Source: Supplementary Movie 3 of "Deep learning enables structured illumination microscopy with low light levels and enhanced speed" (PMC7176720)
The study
SIM normally computes one super-resolution image from 15 raw images. The authors train neural networks on fixed-cell images to do this reconstruction, and test them on several cell structures and on living cells.

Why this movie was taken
It is the two-colour live-cell test in low light. COS-7 cells express the microtubule-associated protein EMTB-3xmCherry (labels microtubules) and are stained with MitoTracker Green (labels mitochondria). The same region is shown twice: left, listed as conventional SIM reconstruction (it might instead be the average of the raw images; unsure); right, output of the network scU-Net. Display colours are not explained; judging by shape, green is probably microtubules and red mitochondria, the reverse of the dye colours. Lasers: 488 nm at 2%, 561 nm at 1%; exposure 50 ms. 63 frames; frame interval not stated. Scale bar stated as 1 µm, but none is visible in the frames supplied.

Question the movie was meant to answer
How do microtubules and mitochondria behave relative to each other over time, and how do the two panels compare?

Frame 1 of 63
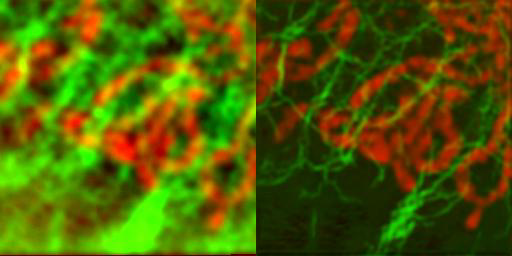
These COS-7 cells organise their mitochondria on a microtubule network. Microtubules are stiff polymers that grow and shrink mainly at their plus ends; EMTB, the microtubule-binding domain of ensconsin, decorates their lattice. MitoTracker Green accumulates in mitochondria. In other work, kinesin-1 and dynein haul mitochondria along microtubules through Miro and TRAK adaptors [PMC8077471], while fission and fusion reshape them. The movie will test whether the two systems move together, and whether a network trained on fixed cells can follow them in dim light.

Judging by shape, the thin filaments are probably microtubules and the thicker tubules mitochondria. The mitochondria are mostly elongated and curved, not fragmented into small spheres, which suggests no severe stress; several crowd into a central cluster, and one bends into a loop with a short tail. Microtubules thread between them, some running along an arched mitochondrion, and a dense bundle leads from the cluster into a region almost free of mitochondria. This closeness fits microtubule-guided positioning, but one frame cannot show attachment or transport.

The blurrier panel supports the larger mitochondria and the bundle. The bundle is a featureless wedge there partly because its signal is at the top of the display range, so the panels cannot be compared fairly at that spot. That panel does not resolve the finest filaments, and their apparent branches are more likely crossings or reconstruction errors than true branching.

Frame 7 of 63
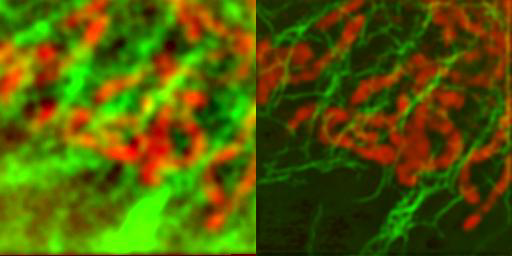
The mitochondria are remodelling locally while the main microtubule tracks stay in place. The arched mitochondrion thins along its crest: mitochondrial signal at its weakest point falls from about 70% to about 50% of the ends in the blurred panel, and fluctuates between about half and full strength in the network output. It never falls to background, and where microtubules cross the crest they make it look cut. Thinning under tension or a bend out of focus fits better than Drp1 fission. The small round mitochondrion beside the diagonal microtubule bundle was already there in the first frame, so it is not a fragment of the arch.

The loop with a tail does open, by the second frame, and mostly stays open in the network panel: the tail remains on one arm and the other ends bluntly. The blurred panel only dims there, so my "loop" may have been two touching mitochondria.

The dense bundle barely moves, which rules out whole-cell drift and fits motors or bending microtubules shifting individual organelles. The finest filaments change paths between consecutive frames, so I would not read them as growth or shrinkage.

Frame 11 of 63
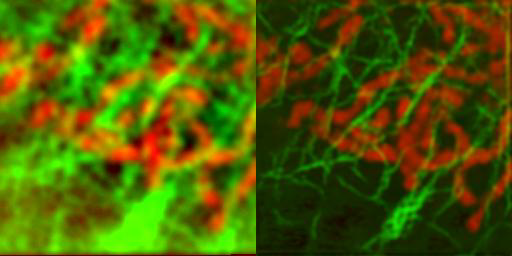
The mitochondrial network is reconnecting in one place while it shifts locally in others. At the edge of the central cluster, the curved tubule and the tubule to its outer side are apart at first; they draw together by frame 9 and then lie as one continuous band, and both panels show this. Such end-to-side contact could be fusion, which mitofusins and OPA1 carry out, but close apposition or overlap would look the same without evidence of shared matrix. The cluster itself now separates into clearer tubules around gaps, probably as they slide past one another.

The diagonal microtubule bundle keeps its course between the mitochondria, but its outer end bends more steeply in both panels. Motor forces could buckle it, or different filaments may have come into focus.

The arched mitochondrion stays thin at its crest. Both panels still carry mitochondrial signal across it, at roughly half to two-thirds of the strength of its ends, so nothing suggests that it has divided or fused there. The dense bundle stays put.

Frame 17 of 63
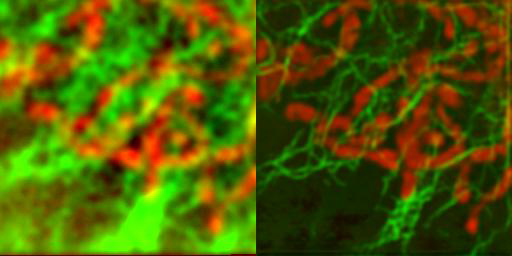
The mitochondria keep changing shape in place, and one is extending along the dense microtubule bundle. The tubule leaving the underside of the central cluster lengthens gradually until its tip meets the bundle's inner end in both panels. Kinesin pulling on its leading end could produce this, but growth of a tip into focus would look alike, and no motor is labelled.

Inside the opening of the cluster a small rounded mitochondrion stands clear of its neighbours at frame 17, in both panels. It is not new: a similar body was there around frames 3-4 and 9-11 and was hard to separate at frame 7. A piece that moves within the opening, or in and out of focus, fits this better than a fresh fragment cut off by Drp1.

The band I described as possibly fused now shows a narrow break, so brief contact or overlap fits better than fusion, though one frame is thin evidence.

The diagonal microtubule bundle stays, but its steep outer end fades after frame 15 in both panels, through defocus or depolymerisation. Faint filaments in the organelle-poor region come and go only in the network output, so they probably reflect weak signal.

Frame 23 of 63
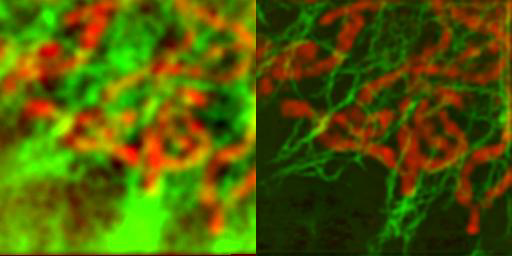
The microtubules change course around mitochondria that mostly keep their contacts. In the network output, filaments come to run between the mitochondria at the cluster's outer side, and the blurred panel shows microtubule signal strengthening there too. They seem to cut the tubules apart, but mitochondrial signal beneath them is as strong as before in both panels, so the links persist and the tracks lie over or under them.

The tubule beneath the cluster stops advancing at the dense bundle. From frame 22, microtubules flank its side in both panels, and at frame 23 the bundle's wedge turns several degrees more upright, so that bundle is no longer fixed. Sliding, bending or new growth are all possible.

On the cluster's other side, the break in the band lasts, with signal there at about half strength. The horizontal tubule instead curves into the descending one as a hook, as at the start, mainly in the last frame. The blunt lower end of the descending tubule meets its slanting neighbour as a Y by frame 23 in both panels. Contacts that swap partners like this are safer to call apposition than fusion. The rounded mitochondrion in the cluster's opening now lies against the tubule beside it.

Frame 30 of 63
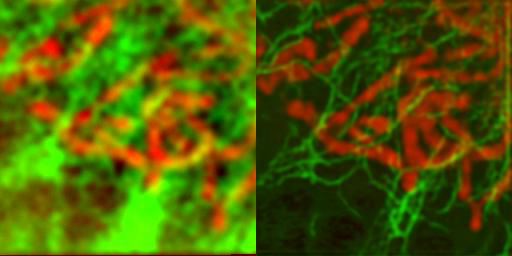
The mitochondria beside the cluster lengthen while a cleft widens between them and the cluster. At the top, a compact mitochondrion that brightened around frame 26 draws out by frame 30 into an arch over the cluster's shoulder and links more firmly to the slanting tubule, alongside a short microtubule bundle whose signal increasingly overlaps it. Both panels show this, which fits motor-driven stretching along that track, though a tubule tilting into focus would look similar. The slanting tubule and the cluster's outer-edge tubule now outline a V.

Between the V and the cluster's upright stem, mitochondrial signal in the blurred panel sinks from about a third of typical cluster brightness to about an eighth, so the organelles are parting there.

The horizontal tubule points at the cluster's side, but its link there stays dim. The Y at the lowest junction persists, so that contact lasts longer than the hook did.

Beneath the cluster, the tubule shortens to a rounded tip on a narrow neck. Drp1 constriction is possible, but I see no complete separation. The dense microtubule bundle remains below it, so retreat of the mitochondrion need not mean loss of its track.

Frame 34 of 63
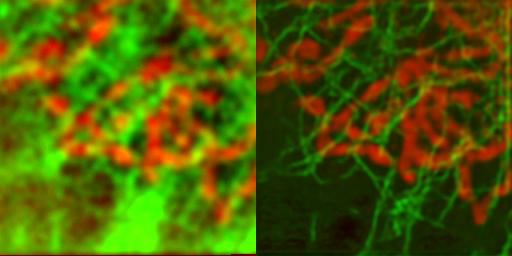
The mitochondria beside the cluster part from it as microtubules reach down between them. Both arms of the V stay continuous: where filaments cross the lower arm it looks cut, but its mitochondrial signal never drops below about 70% of the rest of the arm in either panel. The real gap lies between the V and the cluster's upright stem, where mitochondrial signal falls to background by frame 34. From frame 31, the short microtubule bundle on the cluster's shoulder extends into that cleft in both panels; sliding or refocusing could do this as well as growth. The filaments may push in, or simply occupy space the organelles left.

Other contacts form. The small mitochondrion outside the V moves more than its own width toward the V's apex between frames 28 and 34, and the horizontal tubule joins the cluster's side by about frame 34. Motors could drive both. At the top, the lengthened mitochondrion draws back into a thicker, rounder body, so its extension was reversible.

The tip beneath the cluster pulls back nearly another tubule's width until frame 33, but stays attached, and its neck looks wider, which weakens my earlier suggestion of Drp1 constriction.

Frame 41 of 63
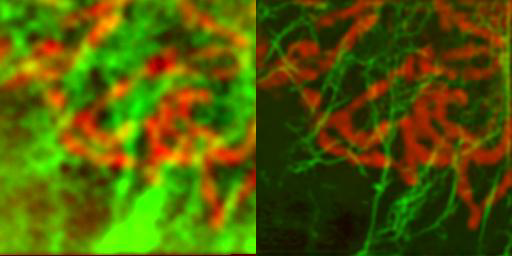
The V of mitochondria is now separated from the cluster by a cleft with a microtubule track in it. The V's arms remain continuous, but the lower arm's inner end loses signal where it meets the cluster's stem, to about a third of its own brightness in the blurred panel, and the V's inner tubule ends free by frame 41. Lost contact, fission or tilting would all fit, and the cleft is clear in both panels.

The microtubules are becoming more aligned. The track running down past the cluster into the organelle-poor region passes through this cleft and is clear in both panels, while in the network output the dense bundle's tangle resolves into more parallel filaments. Sliding or bending under motor forces could do this, as could a focus change. A track that fills the space between organelles may help hold them apart, but I cannot tell cause from coincidence.

The small mitochondrion at the V's apex starts to leave in the last two frames, pointing along a filament toward the mitochondrial group beyond. At the lowest junction microtubule signal lies along the slanting mitochondrion, fitting track-guided positioning without proving attachment.

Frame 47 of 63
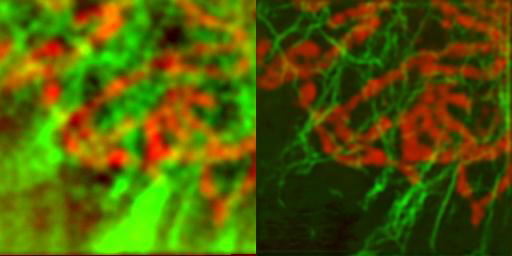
One mitochondrion changes partners along a microtubule. The small mitochondrion that sat at the V's apex moves away about one body width from frame 41 and joins the group beyond, where mitochondrial signal in the former gap rises from about 20% (frame 38) to over 70% by frame 42 in the blurred panel and from under 10% to over 50% in the network output. A filament in the network output runs along its path, so this is the movie's best candidate for track-guided movement, though no motor is labelled and fusion is not shown.

The compact mitochondrion at the cluster's top also stretches toward the V's upper arm. Their link strengthens by frame 44 in both panels, to about half the brightness of its ends in the blurred one, so it is a thin bridge or two touching tips.

The microtubule track into the organelle-poor region loses its lower part after frame 45, leaving a short segment in both panels, while straight filaments become clearer on the dense bundle's other side. Plus-end shrinkage is possible, but so are sliding and defocus. Mitochondria nearby hold their positions as the track shortens, so they probably do not depend on it alone. At the lowest junction, one arm thins in the last frames.

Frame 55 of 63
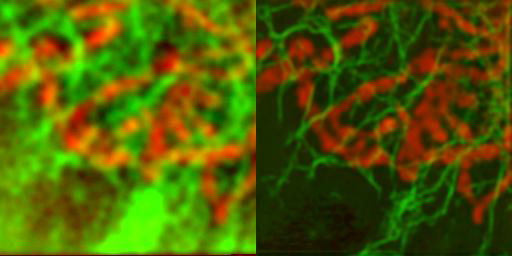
The microtubules are reorienting around the mitochondria, several of which draw into shorter, rounder bodies. Slanting microtubule signal strengthens between the V's upper arm and the cluster, clearest in the last frames of both panels. The compact mitochondrion rounds up there around frames 48 to 51 and its link to the upper arm weakens, from about half to about a third of the ends' brightness in the blurred panel, then partly recovers by frame 55, so that join was at most transient. Loss of tension on a stretched tubule could cause this, as could fission or tilting out of focus. The V's inner tubule also shortens to a rounded body by about frame 51.

At the cell's mitochondria-poor side, the remaining short track segment is gone by frame 54 in both panels, which fits plus-end shrinkage but also defocus or sliding. The dense bundle's straight filaments become kinked in the network output, perhaps buckled by motors.

The tubule beneath the cluster lengthens toward this bundle until frame 53, then retracts within a frame. The small mitochondrion that joined the outer group, by contrast, elongates and stays in contact with it, so shape changes are local, arguing against a general stress response.

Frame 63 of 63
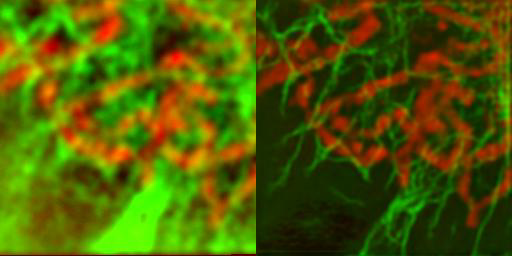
The mitochondria keep exchanging contacts as one microtubule track beside them is lost. The slanting microtubule signal between the V's upper arm and the cluster weakens from about frame 59 and is almost gone by frame 62 in both panels, while cluster tubules spread into its place. Depolymerisation, sliding or defocus could explain this. The V's inner mitochondrion now joins the cluster through a small arch, by fusion or apposition, which bridges the cleft that had separated them.

At the cluster's base, the formerly straight horizontal tubule curves inward into an arc from about frame 59, which leaves a notch beside the upright stem without a complete break. Its link to the outer piece weakens to about 60% of its ends' brightness by frame 63 in both panels. A contact being pulled apart or tilting fits this partial loss as well as early Drp1 fission. The tubule beneath narrows and again reaches the dense microtubule bundle, which spreads toward it, so this contact recurs.

Overall, the mitochondria remodel locally along shifting microtubules without lasting fragmentation. Both panels support the larger changes; single filaments seen only in the network output remain unverified, and directed transport is not demonstrated.

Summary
In COS-7 cells, microtubules act as tracks on which motors can move mitochondria, while fission and fusion reshape them. Here the mitochondria remodelled locally but stayed within the same territory. An arched mitochondrion thinned along its crest by frame 7 without breaking. The tubule beneath the cluster reached the dense microtubule bundle by frame 17, retracted until frame 33, lengthened modestly until frame 53, retracted, and touched the bundle again by frame 63. A cleft opened slowly between the cluster and the V of mitochondria beside it, was free of mitochondrial signal by frame 34, and was bridged by a small arch at the end. A small mitochondrion moved to the V's apex by frame 34, then left it and joined another group by frame 42. The horizontal tubule swapped contacts repeatedly between the cluster and its neighbour.

Microtubules shifted too. The dense bundle was steady at first, swung several degrees more upright at frames 23–28 and swung back; one track disappeared by frame 54 and another by frame 62. Fission, fusion, motor pulling and microtubule shrinkage are plausible causes, but focus changes could explain many individual events. The mitochondria showed no lasting general fragmentation.

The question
The movie answers partly. Mitochondria and microtubules lie close together and both rearrange, but not in lockstep: mitochondria changed shape beside a steady bundle (frames 1–17), and held position while a nearby track shortened (frames 45–47). Two events do pair them: a track ran through the cleft as it opened, and a filament lay along the path of the mitochondrion that changed groups (frames 38–43). Attachment, directed transport and speed cannot be established. Apparent cuts in mitochondria where microtubules cross them are mostly overlay.

Both panels agree on larger events, including the tubule meeting the bundle (frame 17), the cleft (frame 34) and the lost tracks (frames 54 and 62). The network output separates filaments where the other panel shows a wedge, but that wedge is at the top of the display range, so this is not a fair test of resolution. Overall brightness hardly changes through the movie, probably because frames were rescaled, so modest fading is weak evidence of loss. Without an independent high-resolution reference, the network's finest filaments and branches remain unverified, and some change between consecutive frames. In the study's brighter microtubule movie, which has such a reference, related networks break up some smooth filaments.

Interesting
The small mitochondrion outside the V moves first to the V's apex (frames 28–34) and then to the group beyond (frames 40–46), with a filament along its second path. I am fairly sure of the displacement, which both panels show, and much less that a motor drove it. TRAK adaptors can work with kinesin-1 or dynein but seem to exclude one when carried by the other [PMC10011603], which would allow such reversals. Faster imaging of labelled TRAK, then Miro or TRAK depletion, would test it. The same test suits the tubule beneath the cluster, which repeatedly approaches the dense bundle and retreats.

Mitochondria never enter the lower region, although it contains the dense bundle throughout. Tracks alone may not set their distribution; anchoring, cell thickness or microtubule modifications could contribute. The label may matter too: the microtubule-binding domain of MAP7 (ensconsin) overlaps kinesin-1's binding site and inhibited its motility in vitro [PMC8985661]. I am fairly sure of the pattern in this small field. Wider volumetric imaging with a different microtubule label and tubulin-modification staining would help.

The lowest Y-shaped junction is present by frame 23 and again at frame 63, while other contacts come and go. It could be a fused branch, but around frames 44–50 the network output thins one arm to about the level seen before the Y formed, so I favour apposition, with low confidence. Photoactivating a matrix marker in one arm would test continuity.

